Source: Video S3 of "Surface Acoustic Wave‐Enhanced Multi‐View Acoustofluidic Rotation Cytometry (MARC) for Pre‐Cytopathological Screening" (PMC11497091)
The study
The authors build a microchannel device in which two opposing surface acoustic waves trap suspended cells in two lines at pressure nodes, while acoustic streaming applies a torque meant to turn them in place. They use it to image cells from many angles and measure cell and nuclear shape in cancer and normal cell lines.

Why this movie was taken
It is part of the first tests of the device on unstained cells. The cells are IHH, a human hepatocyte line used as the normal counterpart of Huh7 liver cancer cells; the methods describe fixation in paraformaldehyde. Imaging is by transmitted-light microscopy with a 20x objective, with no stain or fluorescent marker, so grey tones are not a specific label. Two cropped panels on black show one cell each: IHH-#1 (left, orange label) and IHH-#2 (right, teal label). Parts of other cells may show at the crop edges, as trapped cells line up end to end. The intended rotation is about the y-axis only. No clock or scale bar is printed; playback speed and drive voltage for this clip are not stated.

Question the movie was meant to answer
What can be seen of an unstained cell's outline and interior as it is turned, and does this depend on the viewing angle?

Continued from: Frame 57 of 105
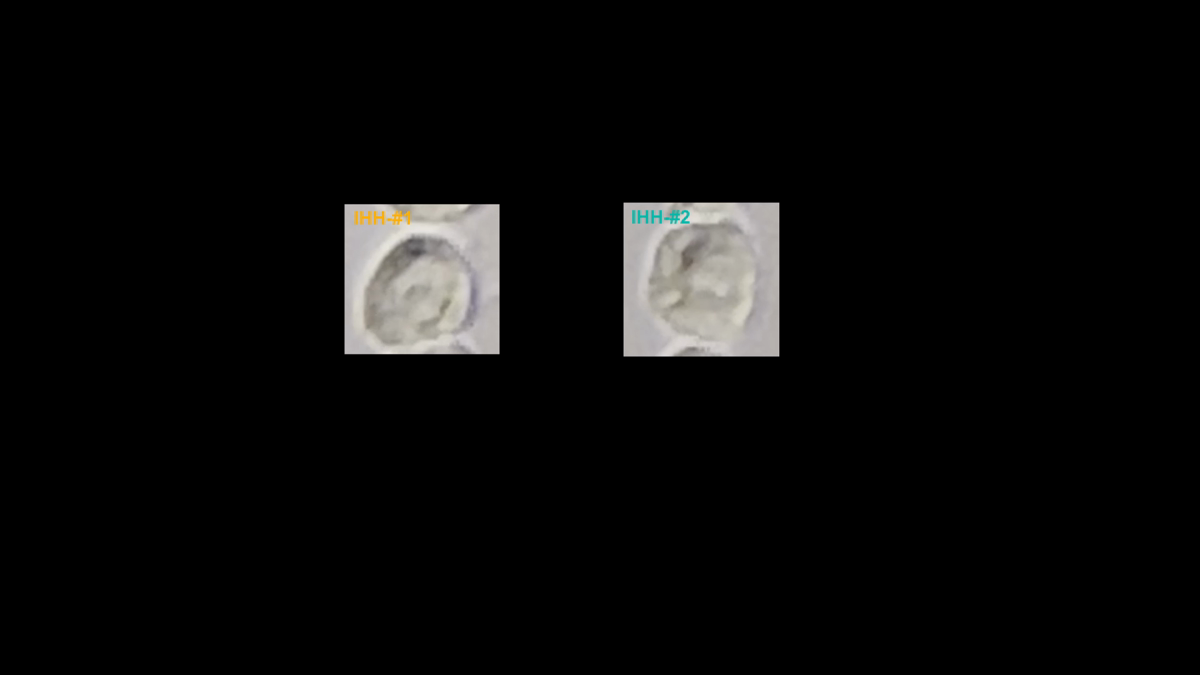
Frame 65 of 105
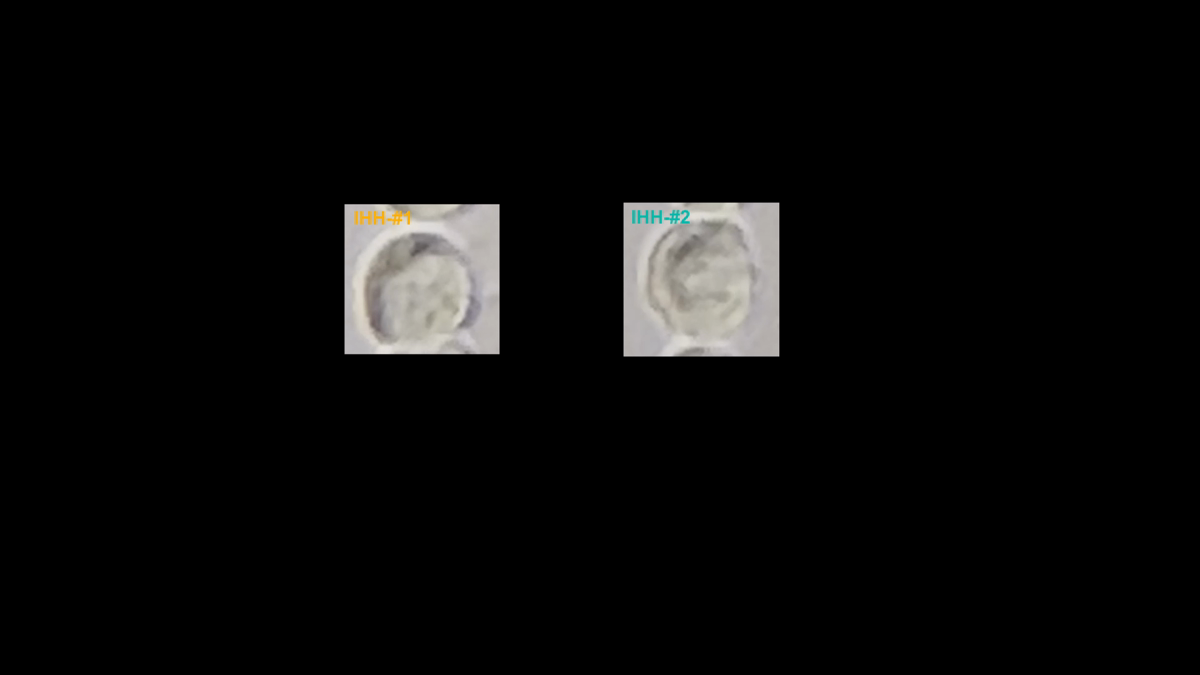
IHH-#1 now presents a nucleus-like view. Shading extends from the upper pole down one flank, until a dark crescent curves around a large, smooth pale area. Several small spots appear within the pale area and stay nearly in place, although most soften; they could be nucleoli in an off-centre nucleus. However, the crescent lies on the same side as near frame 24, although a patch that left this flank near frame 38 had reached the opposite one by frame 57, about half a turn. A structure fixed in the cell should have swapped sides, so uneven lighting must make part of the crescent. The area also fills most of the cell without a clear lower boundary, and a smooth bulge with dimples remains possible.

IHH-#2 quickly loses its separate pale compartments, which merge into a continuous strip between a thin outer contour and a C-shaped furrow. Discrete vacuoles now seem less likely than a broad lobe overlapping the body. The double contour then persists, so it is not a momentary flicker, though refocusing could contribute. A small dark bump appears on the opposite flank. It is probably not the earlier body, whose streak is still crossing the face.

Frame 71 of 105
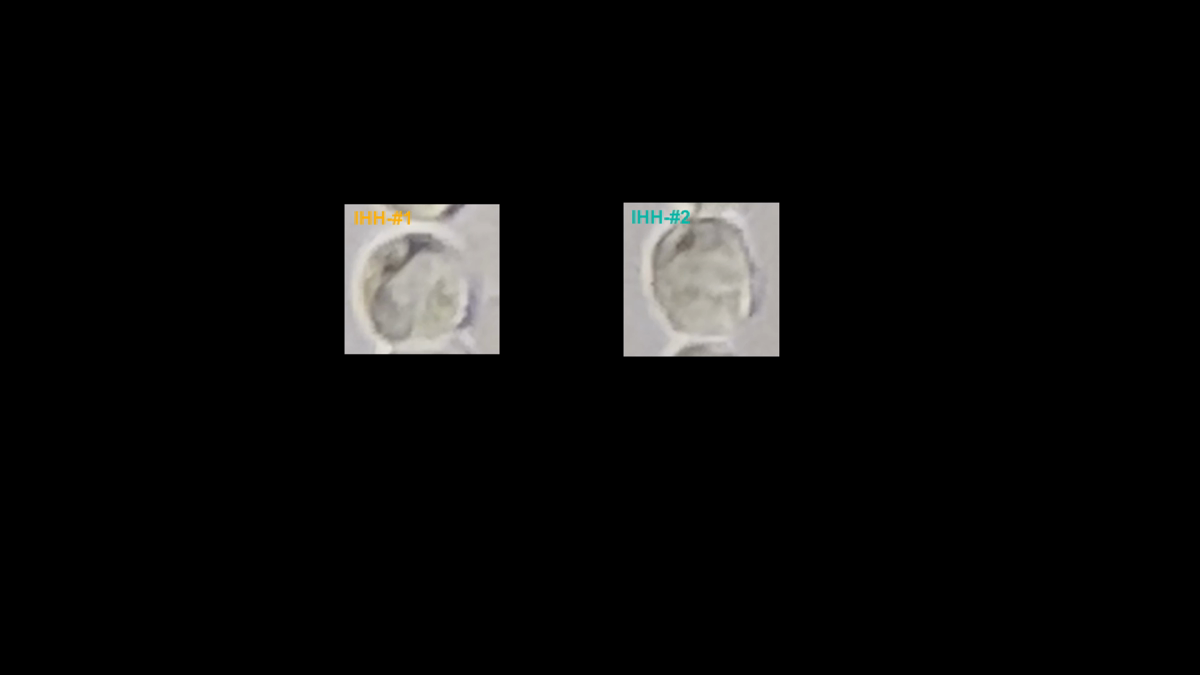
IHH-#1 completes a turn. The crescent's upper part leaves the outer edge and sharpens into an oblique furrow beside a small pale lobe, the spots inside fade, and by frame 71 the cell shows the view it had at frame 1, about 70 frames earlier: the same cleft, lobe and broad pale area. A rigid cell turning one way should do this, and a focus drift should not. The smooth area again divides into a rounded shaded lobe and a paler part. This weakens the single-nucleus reading from frame 65 and favours surface lobes; two nuclei, common in hepatocytes, cannot be excluded without stain.

IHH-#2 brings a flap or overhanging lobe into profile. A dark wedge sharpens on its lower face, then shifts outward and opens into a pale notch, leaving a thin dark tongue outside. It ends the streak that left the opposite flank near frame 52. A similar tongue stood on that opposite flank near frame 30, so this is probably the same attached structure half a turn later. Meanwhile the double contour closes against the other margin, and the C-shaped furrow shrinks to a compact dark patch near the upper pole, where turning moves material least.

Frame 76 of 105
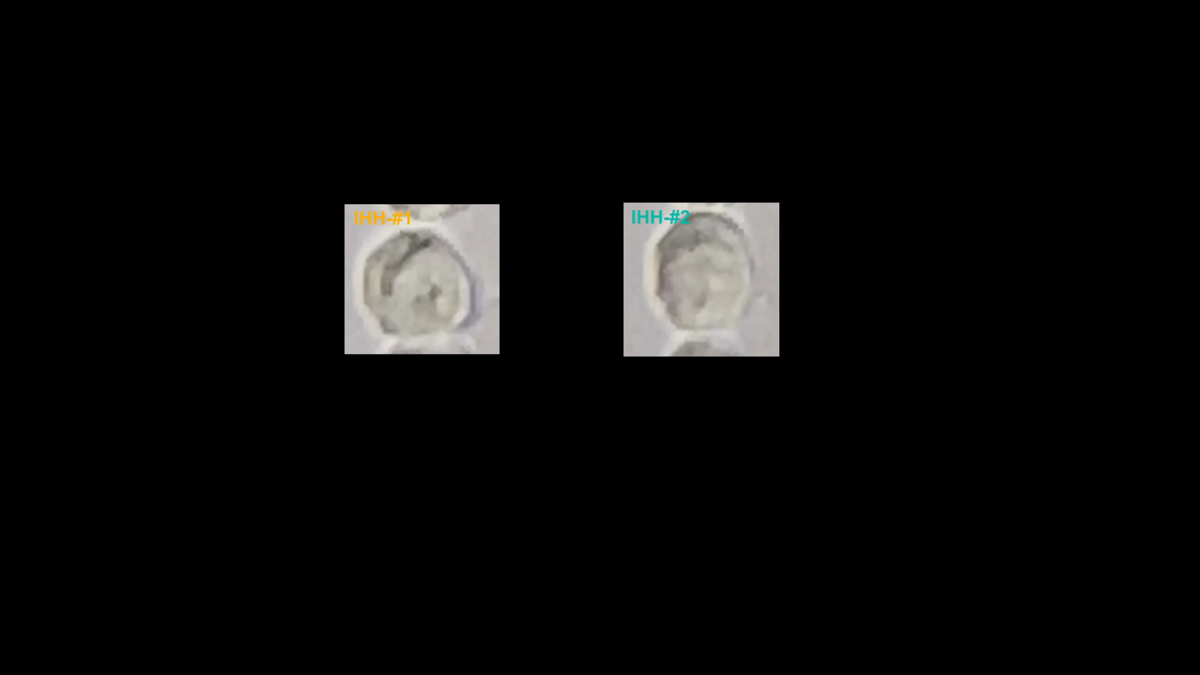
IHH-#1 begins a second turn, passing through its opening views in the same order. The oblique furrow lengthens into a hook whose upper end stays near the pole, while its lower part moves inward behind a wider pale strip. In the paler part two compact spots sharpen, then blur; later a spot lies nearer the middle above a shaded wedge. Furrow and spot drift toward each other, as they did in frames 1 to 7, so they probably lie on opposite faces of the turning cell. The same order rather than a reversed one argues for one-way turning. The shaded lobe of frame 71 breaks up almost at once, as it did early on, which weakens the two-nuclei reading. The spots could be granules, nucleoli or pits.

In IHH-#2 the flank tongue fades until only a pale tip and a faint smear remain, consistent with a flap turning out of focus. The polar patch spreads into a shaded cap and flank crescent around a smoother region; this may be a bulge or nucleus, without a complete boundary to decide.

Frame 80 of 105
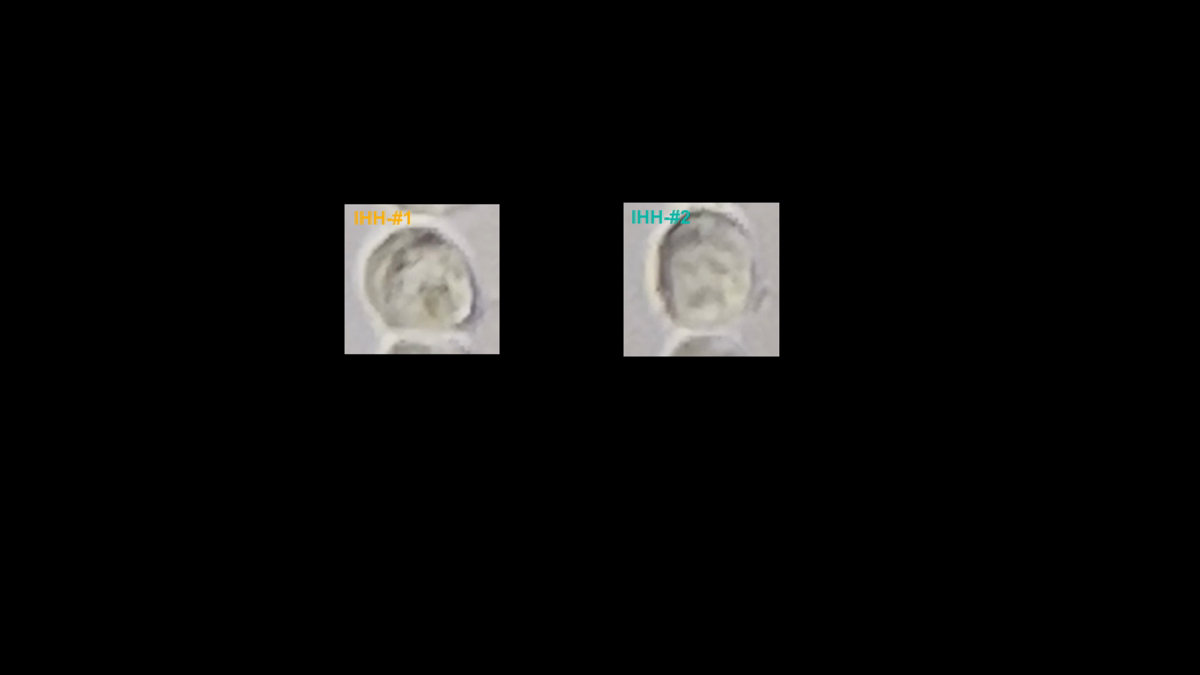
IHH-#1 keeps turning and repeats its views of about frames 7 to 11. The hook softens, then a pale gap opens between a patch that stays near the upper pole and a fainter, patchy strip along the flank. A single edge around a nucleus should not fragment this way, so uneven surface folds or clumped cytoplasm fit better. The two spots in the paler part join into a forked wedge, then separate again at its top, weakening the reading of nucleoli or granules. The whole view matches the forked crevice of the first turn, so this is the same crevice, and the way it forks belongs to that viewing angle rather than to a chance change of focus.

In IHH-#2 the polar cap thins and shading concentrates into a nearly straight band along one flank, beside mottled pale mounds. This favours a fold or thick margin over a nuclear boundary. Outside the opposite flank, a thin curved tongue gradually sharpens. It stands on the flank where the small body was first seen and where the flap arrived near frame 71, so it is probably the same attached structure, although no stalk is visible yet.

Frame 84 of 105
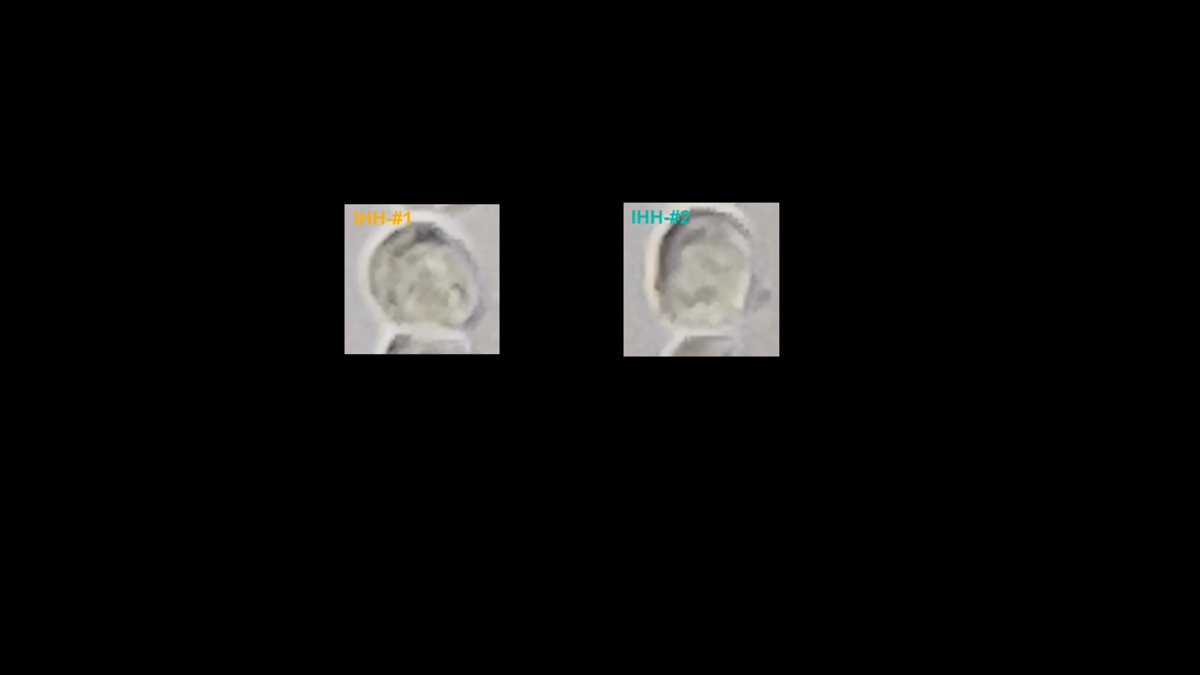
IHH-#1 turns further, repeating about frames 11 to 15, and carries a crevice or dense spot toward the nearby flank. Of the two spots topping the forked wedge, one fades; the other creeps toward that flank and curls around a bright patch. The wedge below spreads into soft shading, so surface relief still fits better than nucleoli. This shift opposes the inward drift of the spot near frame 76. In a see-through cell turning one way, features on the two faces move in opposite directions, so two features have probably passed each other here. Meanwhile the polar patch stays in place and darkens, while the furrow's strip dissolves. The last changes come in a single step, which compression exaggerates.

In IHH-#2, shading gradually spreads inward from the flank band and cap, curving around a rounded paler area above a sharpening furrow. The outline and flank shading again resemble the first frames, so it too may be near the end of a turn. A nucleus is possible, but so is a bulge, because the boundary is open on the opposite side. The outside tongue condenses into a rounded body with a faint band along the flank, much as near frame 3, which favours an attached body over loose debris.

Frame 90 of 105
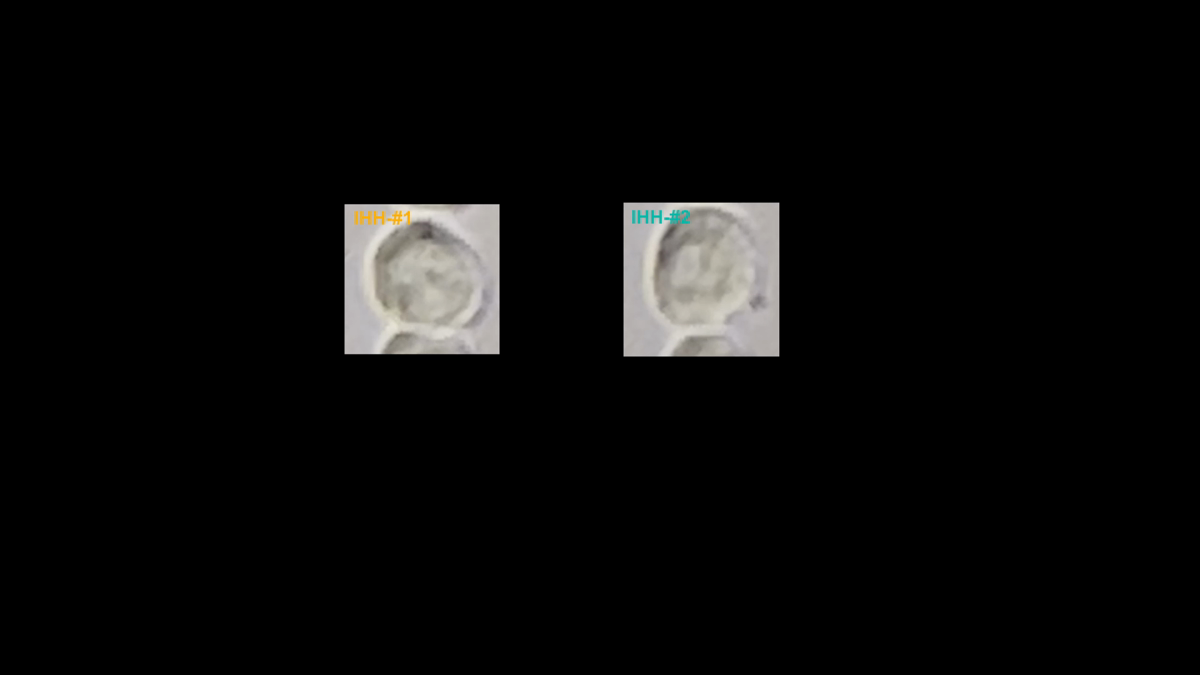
IHH-#1 keeps turning and repeats about frames 15 to 21. A patch near its lower flank sharpens, shifts slightly inward through frame 88, then softens, while a central spot condenses and drifts slowly toward the opposite flank before it blurs. The polar patch barely moves. The same patch and spot appeared together near frame 18, so both belong to this viewing angle; a nucleolus, granule or pit could make the spot. The furrow reconnects to the polar patch, and its pale gap fills until shading caps the upper flank. The smooth area remains compatible with an off-centre nucleus.

In IHH-#2, the flank band softens and the rounded pale area breaks into a small pale oval beside new furrows, weakening the nuclear reading from frame 84. Its upper body broadens above a recess, suggesting lobes seen from a new angle. The outside body sharpens into a knobbly granule and shifts slightly toward the cell, as it did near frames 3 to 8. Its return to the same flank favours a bleb or granule held on the surface.

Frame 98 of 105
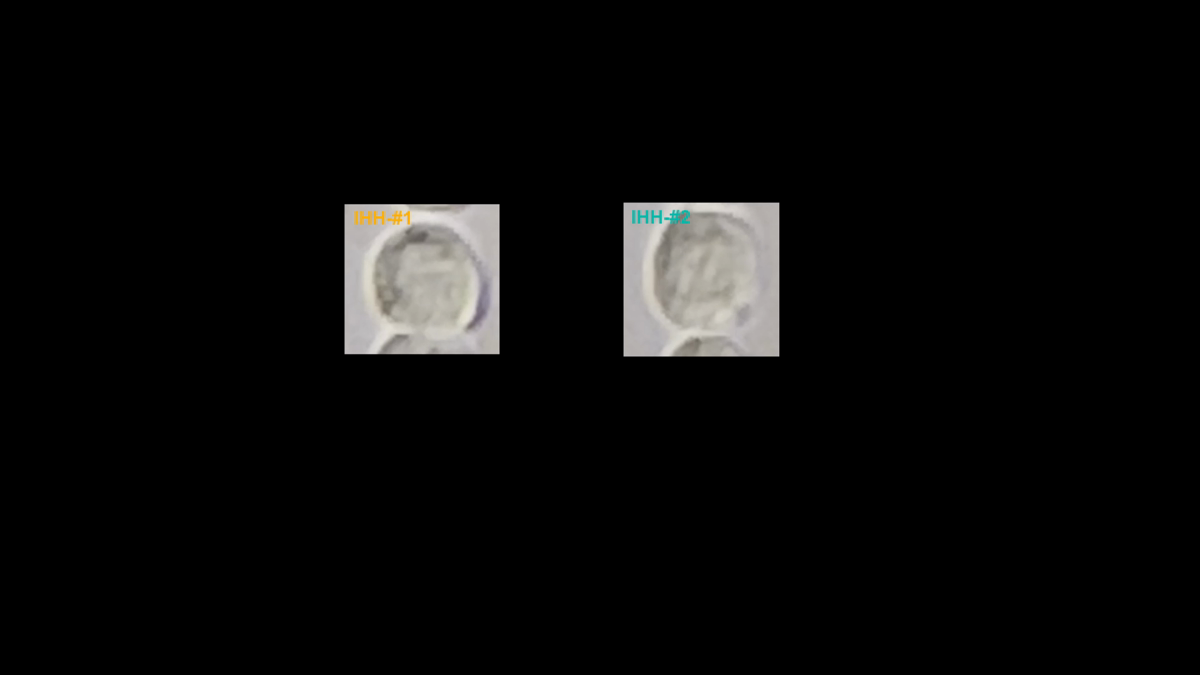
IHH-#1 turns on to the view it had at about frame 29: a dark crescent borders a large, smooth pale area, a compact patch sits near the upper pole, and shading sharpens outside the opposite lower flank. The lower patch slides back to its flank, and the polar patch shifts the same way. This reversal does not mean the cell rocks back, because the same steps followed in the same order about 69 frames earlier; the patch probably rides the face that moves that way before it rounds the flank. The central spot dissolves into soft bands, unlike a compact nucleolus. An off-centre nucleus stays possible, without a closed boundary.

In IHH-#2 the small pale oval narrows into oblique ridges, favouring surface folds, while the recess fills out and the cell becomes a longer oval. The outside granule moves steadily to the flank, then blurs. It also drifts along the cell line, but it did the same relative to the cell in frames 3 to 11. Rotation about an axis slightly tilted from the cell line would repeat this drift, so it does not argue for loose debris.

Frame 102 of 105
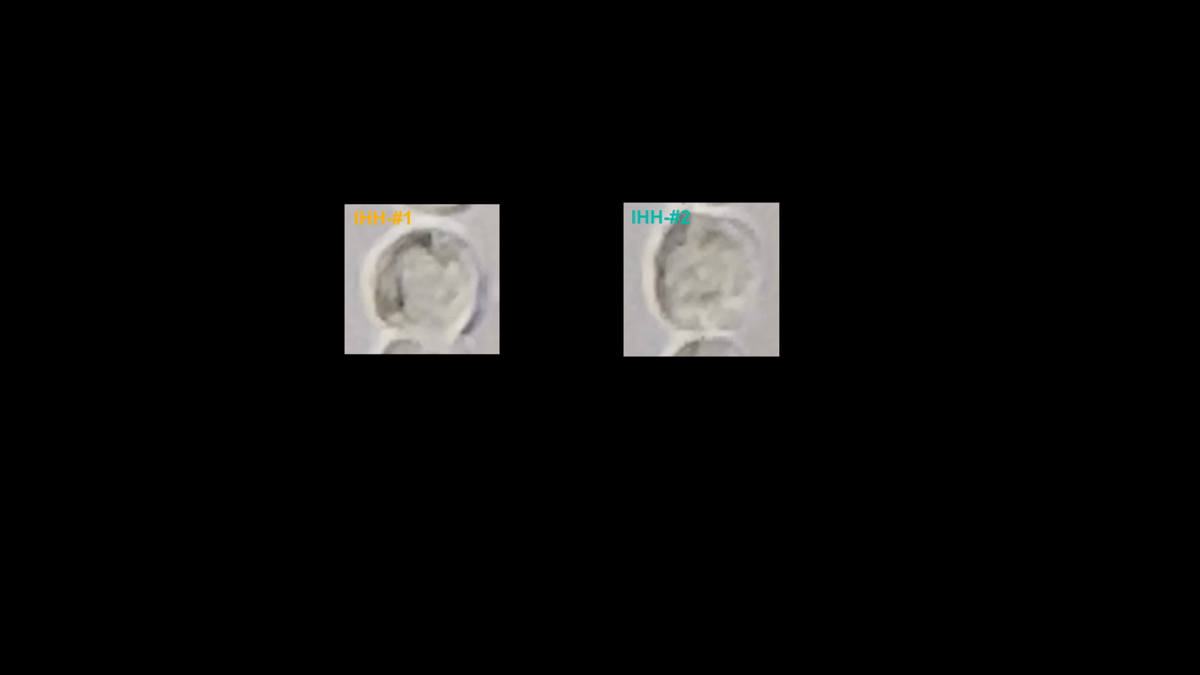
IHH-#1 turns through the views of about frames 29 to 33 again, and the nucleus-like appearance strengthens as it did then. The dark crescent first becomes a smoother arc, then its inner edge sharpens into a thin line, while a shaded patch enlarges on the opposite side below the pole. Together they border a rounded, smooth area above and along one flank, as organelle-rich cytoplasm around an off-centre nucleus would. Because this outline returns at the same angle, it reflects something fixed in the cell, though uneven lighting adds to the crescent. The lower boundary stays open, so a bulge framed by folds is not excluded. The outer shading on the opposite flank thins and pales.

IHH-#2 also completes a turn: its view at frame 102 closely matches frame 13, about 89 frames earlier. The oblique ridges dissolve and the polar cap separates into a flank band and a central patch. The outside granule moves inward, broadens and pales until it looks like a rounded lobe merging with the flank, just as near frames 10 to 13. This strongly favours an attached bleb or lobe, or debris stuck to the surface, over a loose particle.

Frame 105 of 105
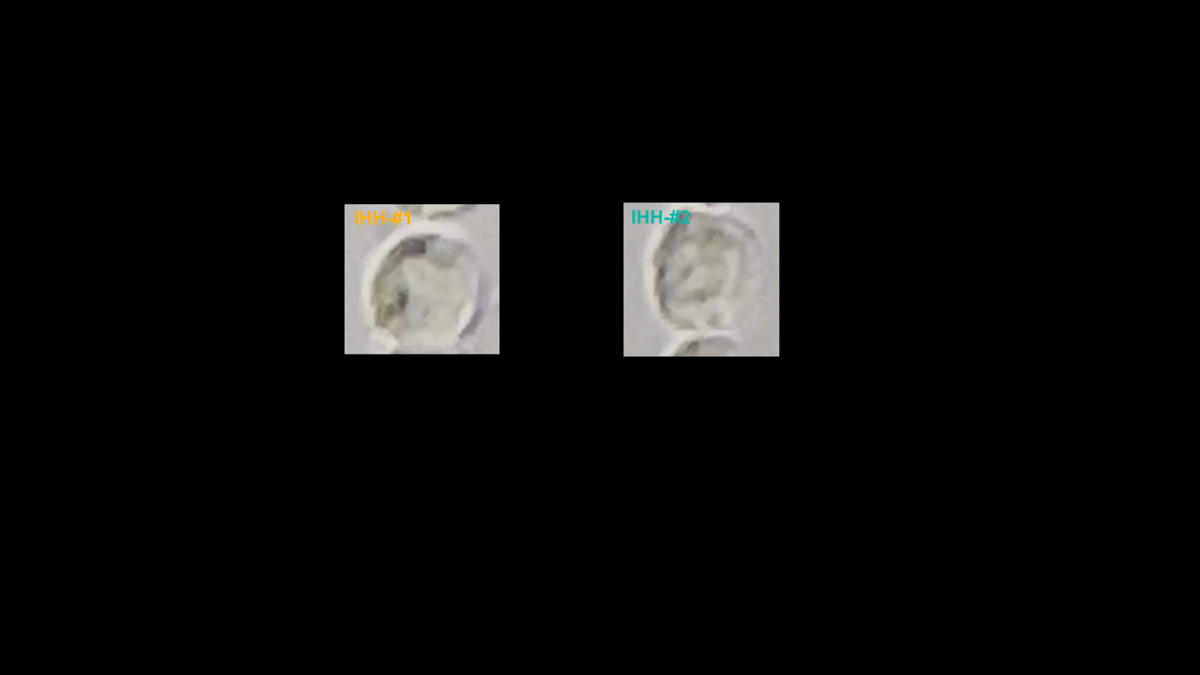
IHH-#1 turns to the view it had at about frame 36, and its nucleus-like outline breaks down just as it did then. The thin inner edge turns ragged, then shortens into a patch on the lower flank. The crescent pales between this patch and the polar patch, as uneven folds or clumped cytoplasm would more readily than one nuclear boundary. The flank patch creeps inward, the start of the same crossing seen from frame 30 to 57. The smooth area persists, so an off-centre nucleus is still possible. The whole cell also shifts slightly along the line relative to its crop.

In IHH-#2, furrows reappear around pale ridges, as near frame 15, and the merged flank lobe gives way to a small dark spot farther inward. The body is again being carried across the face, although whether it is a bleb or stuck debris remains unproven.

Overall, IHH-#1 has made about one and a half turns, at 69 to 70 frames each, and IHH-#2 a little over one turn in about 89. Outline and interior change with view and return with it. Neither nucleus is identified without stain.

